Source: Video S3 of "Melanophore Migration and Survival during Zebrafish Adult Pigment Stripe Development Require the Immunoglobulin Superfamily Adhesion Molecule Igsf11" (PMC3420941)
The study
The authors investigate the zebrafish pigment-pattern mutant seurat, whose adults have irregular spots instead of stripes, asking which gene is affected and how it acts in melanophores (black pigment cells) and their precursors.

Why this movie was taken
It is the wild-type half of a comparison with seurat mutant melanophores in vitro. Melanophores were isolated from adult wild-type fish, plated on type IV collagen and, after one night at 28°C, given fresh L15 medium with 5% serum. They were imaged on an inverted microscope with a digital colour camera. No fluorescent marker is described; melanophores contain dark melanin. Single panel. The red outline, with a small number inside, marks one melanophore chosen as an example for tracking. The file has 25 frames. The caption gives a 48 h duration, whereas the methods describe hourly positions from 12 to 36 h after medium change, so the exact timing is unsure. No clock or scale bar is evident.

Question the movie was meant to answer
What shape do isolated wild-type melanophores take on this substrate, and how, if at all, do they change position over time?

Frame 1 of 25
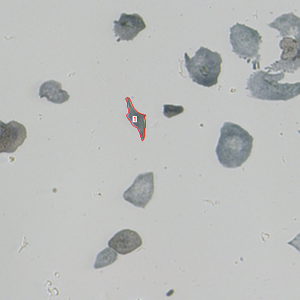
These are adult wild-type zebrafish melanophores, neural-crest-derived cells that migrate and settle to help build the stripes. Here they have been taken out of the skin and left to hold onto type IV collagen, a basement-membrane protein. In such cells, integrin-type adhesions usually grip the matrix, actin pushes the margin outward and myosin pulls the rear in, while melanosomes ride microtubules and actin through the cytoplasm. Melanin is therefore a natural label for the cell body, though very thin, pigment-free lamellae could go unseen. With most neighbours and tissue cues removed, the assay asks what shape and motility the cells have on their own, as the reference for seurat mutants.

The cells have already attached and mostly spread: many are broad and flat, with pigment dispersed nearly to their margins, and some have a paler centre, probably where the nucleus displaces melanosomes. Shapes vary. The outlined cell is a narrow spindle with tapered ends, whereas others are polygonal, and several near the crowded corner have spiky edges that could be small protrusions or retraction fibres. One small, dense cell or fragment beside the tracked cell looks poorly spread. Most cells stand apart, but a few touch. An elongated shape hints at polarity, but a single frame cannot show whether any cell is migrating.

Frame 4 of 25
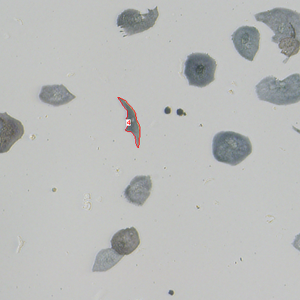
The melanophores are remodelling actively but travelling little, as expected if protrusion and contraction go on around the margin without a lasting front. The tracked cell lengthens and bows into a crescent while its body shifts only slightly, so its tips are probably gripping collagen as tension draws the margin between them. The uppermost cell is more polarised: it pushes out a lobe on one side and leaves thin strands on the other, which makes retraction fibres the likelier reading of the spikes there. Below it, a dense cell pulls in its corner and rounds up; its darker look probably reflects the same melanin packed into a smaller, thicker cell.

In the crowded corner, neighbours withdraw their facing margins and a last thin strand disappears, opening a gap. Contact repulsion could do this, but so could independent retraction. The touching pair stays together.

The small dense cell quickly became two compact bodies and then stayed inert, suggesting death and fragmentation; division is unlikely.

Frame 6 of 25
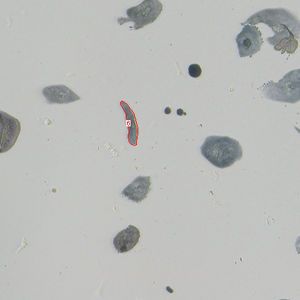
The dense melanophore collapses in place. It first smooths its spiky margin while its dark centre enlarges, then within one frame step packs its melanin into a small black sphere, about a fifth of its former area. The sphere sits where the cell's centre was, so strong cortical contraction with loss of most adhesion would fit better than release from the collagen. Death is plausible, but rounding before division or respreading remains possible.

The touching pair also changes abruptly. The pale partner overlaps the darker cell, then is gone, leaving a dark spot at the contact end. It may have contracted into that spot or detached.

Elsewhere, protrusion and retraction are now coupled into real travel, so "travelling little" no longer fits every cell. The uppermost melanophore advances with its lobe and drags a thin tail, while the large oval cell shifts steadily sideways. The tracked cell withdraws its side spur and blunts its tips but barely moves.

In the corner, the arched cell's arm meets a different, rounder neighbour and neither has yet sprung back, while the pair that separated earlier stays apart. Contact therefore does not have one fixed outcome here.

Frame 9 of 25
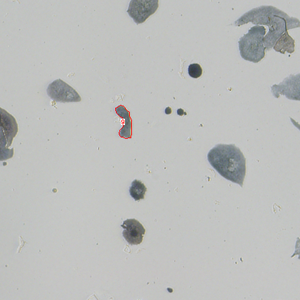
The melanophores are showing that contraction and spreading can be reversed. The polygonal cell below the tracked one pulls in to a small, dark disc over two steps, then partly respreads with a paler centre and jagged edge, so it kept some adhesion and this contraction was not a final collapse. Its neighbour also shrinks and reopens. The dark spot in that neighbour persists, looking larger while the cell is contracted and then lying near its centre, which weakens simple detachment of the lost partner; a remnant carried on or in the cell, or pigment clumping, would fit.

The black sphere has neither divided nor respread and keeps its exact place, making death likelier while showing that it is still attached.

Polarised cells keep travelling, but not always the same way. The uppermost reels in its tail as part of it crosses the field edge. The large oval cell stops its sideways drift and turns, drawing out a pointed corner on its new advancing side and withdrawing a rear spur, probably coordinating front adhesion with rear release.

The tracked cell instead shortens and swells both ends toward its concave side, so its body creeps sideways. The corner neighbours now press against each other, so contact in this pair does not bring prompt repulsion.

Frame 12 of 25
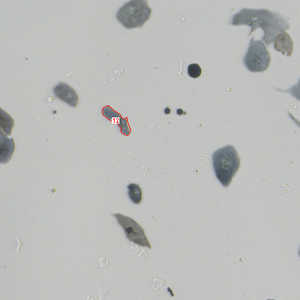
The melanophores keep switching their polarity, so much of their effort goes into changing shape rather than travelling. The tracked cell keeps its lower tip nearly in place and extends the other end away toward its concave side, first as a sharp point, then as a blunt lobe. It pivots, probably around a lasting collagen adhesion, and ends nearly straight with a small new spur on its outer side.

The large oval cell loses its pointed corner within one step, then tapers at a different place while its body stalls; its advancing corner was therefore not a lasting front. The cell with the dark spot elongates from a disc into a spindle as its ragged cleft closes, suggesting bipolar traction. Its small neighbour opens a little further and then contracts again, so respreading was not sustained.

The upper-edge cell, never wholly out of view, draws back into the field, so it has reversed its travel. In the corner, the rounder melanophore pulls back from its arched neighbour, leaving tapered points facing across the gap, so contact again proves temporary.

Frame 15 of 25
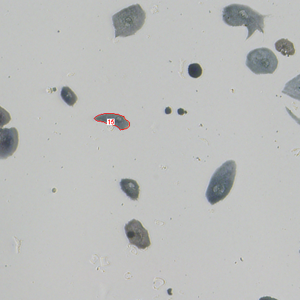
The large oval melanophore resumes directed travel: its tapered end, which I had left undecided, becomes the front. That end rounds, broadens and advances while the opposite margin narrows and follows. Two pale patches, probably nuclei or pigment-poor regions beside them, shift into the front half, suggesting that the cell interior is being pulled forward with the margin.

The tracked cell withdraws its outer spur within one step, then bows and drives a sharpening tip farther toward its concave side. Its other end only swings slightly and blunts, so it still turns more than it travels.

In the corner, the arched cell abruptly pulls in its broad arm, leaving spikes that are probably retraction fibres. Its rounder neighbour absorbs its tapered point and becomes a disc with little change in spread area, and all three cells now stand apart. The right-edge cell swaps a thin process for a broad margin in one step.

The dark-spot cell loses both spindle tips, so its bipolar traction was brief. A small cell on the far side of the tracked one loses nearly half its spread area and darkens, as contraction packs its melanin. The upper-edge cell moves fully into view, completing its reversal.

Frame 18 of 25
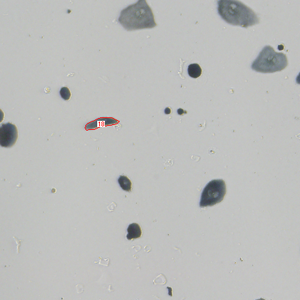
Contraction now outpaces spreading in many of these melanophores, and in two it ends in abrupt collapse. The dark-spot cell stays broadly spread, then within one step packs its melanin into a black body with a small knob just where the dark spot lay, which suggests that the spot is a separate remnant on the cell. The small granular corner cell also packs into a black sphere after overlapping its disc-shaped neighbour, which is left notched beside it. Loss of adhesion under cortical tension fits, and death is plausible, but respreading remains possible. The contact may be incidental, because the granular cell was already shrinking before it touched.

The small melanophores shrink and darken gradually, so their pigment is probably being concentrated by smaller, thicker cell bodies. The large oval cell advances once more, then its front stalls while its rear keeps pulling in, shortening it.

The tracked cell now travels as well as turning: its leading tip withdraws, then extends beyond its earlier position as the other end steadily retreats, an inchworm-like step.

The arched cell absorbs its spikes into a smooth oval, supporting retraction fibres, while the upper-edge cell reverses again and extends out of the field.

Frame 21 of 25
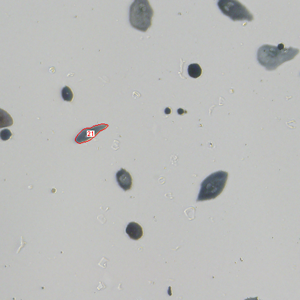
Some melanophores regain a balance between contraction and spreading. The tracked cell keeps travelling as a polarised spindle: its leading end broadens from a point into a rounded lobe while its rear thins and draws in. Adhesion at the front and myosin-driven release at the back would explain this, and would make its travel more persistent than its earlier pivoting.

The small central cell, which had been shrinking, respreads with a paler centre and pointed ends. The dark-spot cell's knob merges into its outline, and the cell changes shape before rounding again, so it is still mechanically active and its death is less certain. The large oval cell elongates again, drawing out both tips, whereas the upper-edge and arched cells lose visible area.

The black corner body stays fixed while its disc-shaped neighbour extends a lobe past it, suggesting an inert remnant that does not repel.

At the left edge, a large cell with its melanin massed inside a thin pale rim packs down into a small sphere in one step. Its neighbour, which it had touched off and on for many frames and met again just before, advances into the field. Their earlier contacts passed without collapse, so touch alone is an unlikely trigger.

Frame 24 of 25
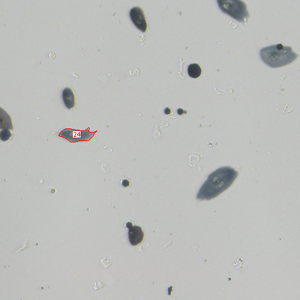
The tracked melanophore completes a clear migration cycle: its front stays broad and advances while its rear, still stuck to collagen, is drawn into a thin strand. The strand then shortens into the body, leaving two short spikes, so adhesion release probably limits how fast the cell travels. This supports the persistent polarity I inferred earlier.

Several other cells lose spread area. The small central cell holds its shape briefly, then contracts over two steps into a black sphere, so its respreading was not sustained; death or detachment is plausible. The upper-edge cell withdraws its far end while its lower end stays put, narrowing and darkening gradually as its pigment is concentrated. The small cell nearest the tracked one instead respreads somewhat, so the trend is not universal.

The dark-spot cell abruptly gains a small attached sphere, which then persists. It is about as wide as the dark spot the cell carried before it contracted, so the sphere is probably that remnant pushed to the margin; a bleb or fragment is less likely but not excluded.

The large oval cell lengthens and then broadens one end while the other barely moves: extension without matching rear release. The disc-shaped corner cell lengthens its lobe once more and then shortens it, while the black remnant stays fixed.

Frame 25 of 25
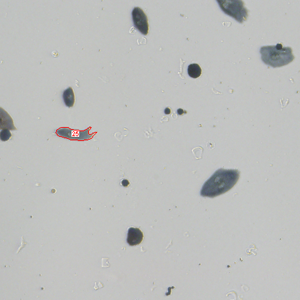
The tracked melanophore keeps migrating with adhesion at its back as the apparent brake. Its rounded front advances while the two rear spikes stay in place, and the margin between them pulls in to deepen a fork. Myosin tension is probably hauling the cell body away from two collagen attachments that have not yet let go.

The large oval cell now pulls in its tapered end while the other end squares off and edges forward, so the rear release missing earlier follows with a delay. The upper-edge cell lengthens and regains paler patches, a partial respreading. The disc-shaped corner cell withdraws its pointed lobe beside the unchanged remnant.

The dark-spot cell's attached sphere no longer stands free, and a blunt bulge lies at the same end. The remnant has probably been drawn back against or over the cell, as it lay before. It is as black as the cell, whereas a new bleb would usually be poor in pigment, so bleb retraction is a weaker reading; it could also have floated away.

Overall, these wild-type cells take variable, often elongated shapes and some truly travel, but polarity is often temporary and several cells collapse.

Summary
Adult zebrafish melanophores on collagen IV balance protrusion, adhesion and contraction, with melanin marking the cell body. Integrin grip, actin-driven protrusion and myosin-driven release are the likely machinery, inferred from other cells. Frames are about 1 h apart if they span 12–36 h, or about 2 h apart if they span 48 h.

Already spread at frame 1, the cells first reshaped more than they travelled. By frame 6 some polarised, and one collapsed into a dense sphere. Around frames 7–12 cells contracted, respread and switched polarity. The large oval cell drifted one way, turned, ended almost a cell length from its start by frame 15, then stalled and partly drew back. The tracked cell pivoted early, began inchworm-like travel around frame 17, and by frame 25 was migrating with a rounded front and forked, anchored rear. Meanwhile several cells shrank and darkened, and others collapsed abruptly around frames 18–24. Contacts in the crowded corner were mostly temporary.

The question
Partly answered. Isolated wild-type melanophores take no single shape: they are broad polygons and discs, spindles or crescents, and individuals switch between these (frames 1, 6, 15). Elongated forms are common, and few fine processes are visible, though very thin pigment-free lamellae could be missed.

Some cells truly migrate. The tracked cell ends about one and a half of its own lengths from its start, with most of this gained after frame 15 (frames 15, 21, 25). Others mainly reshape, shrink or collapse. Speeds cannot be given without a scale and firm timing. In the companion seurat movie the outlined cell stays a disc and ends almost exactly where it began, but one chosen cell per genotype cannot establish the difference.

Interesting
1. At least five cells packed into dense bodies, most within one step (frames 6, 18, 20, 24), while others lost spread area gradually. This could be death, or adhesion failing under contraction, although the first sphere never left its place. I am confident of the collapse but not its cause; the dark-spot cell kept changing shape afterward. Caspase and membrane-integrity dyes, with and without myosin inhibition, would separate these.

2. The pale partner of a touching pair disappeared in the same step that a dark spot appeared on or in its neighbour (frames 6–17). The spot is about the width of small spheres left by other collapsed cells, showed as a knob when the neighbour contracted (frame 18), and probably came out as an attached sphere (frames 22–24). The partner most likely collapsed onto its neighbour, as the granular corner cell later did beside the disc-shaped cell. I am moderately confident; whether it was ever engulfed is unknown. Differently labelled cells, confocal sections and a lysosome marker would test it.

3. The tracked cell's rear stuck, thinned and retracted, ending as a fork with two spikes (frames 21–25). Adhesion release may limit its speed. I am moderately confident for this cell only. Varying collagen IV density, imaging paxillin and perturbing myosin or integrin would test it.

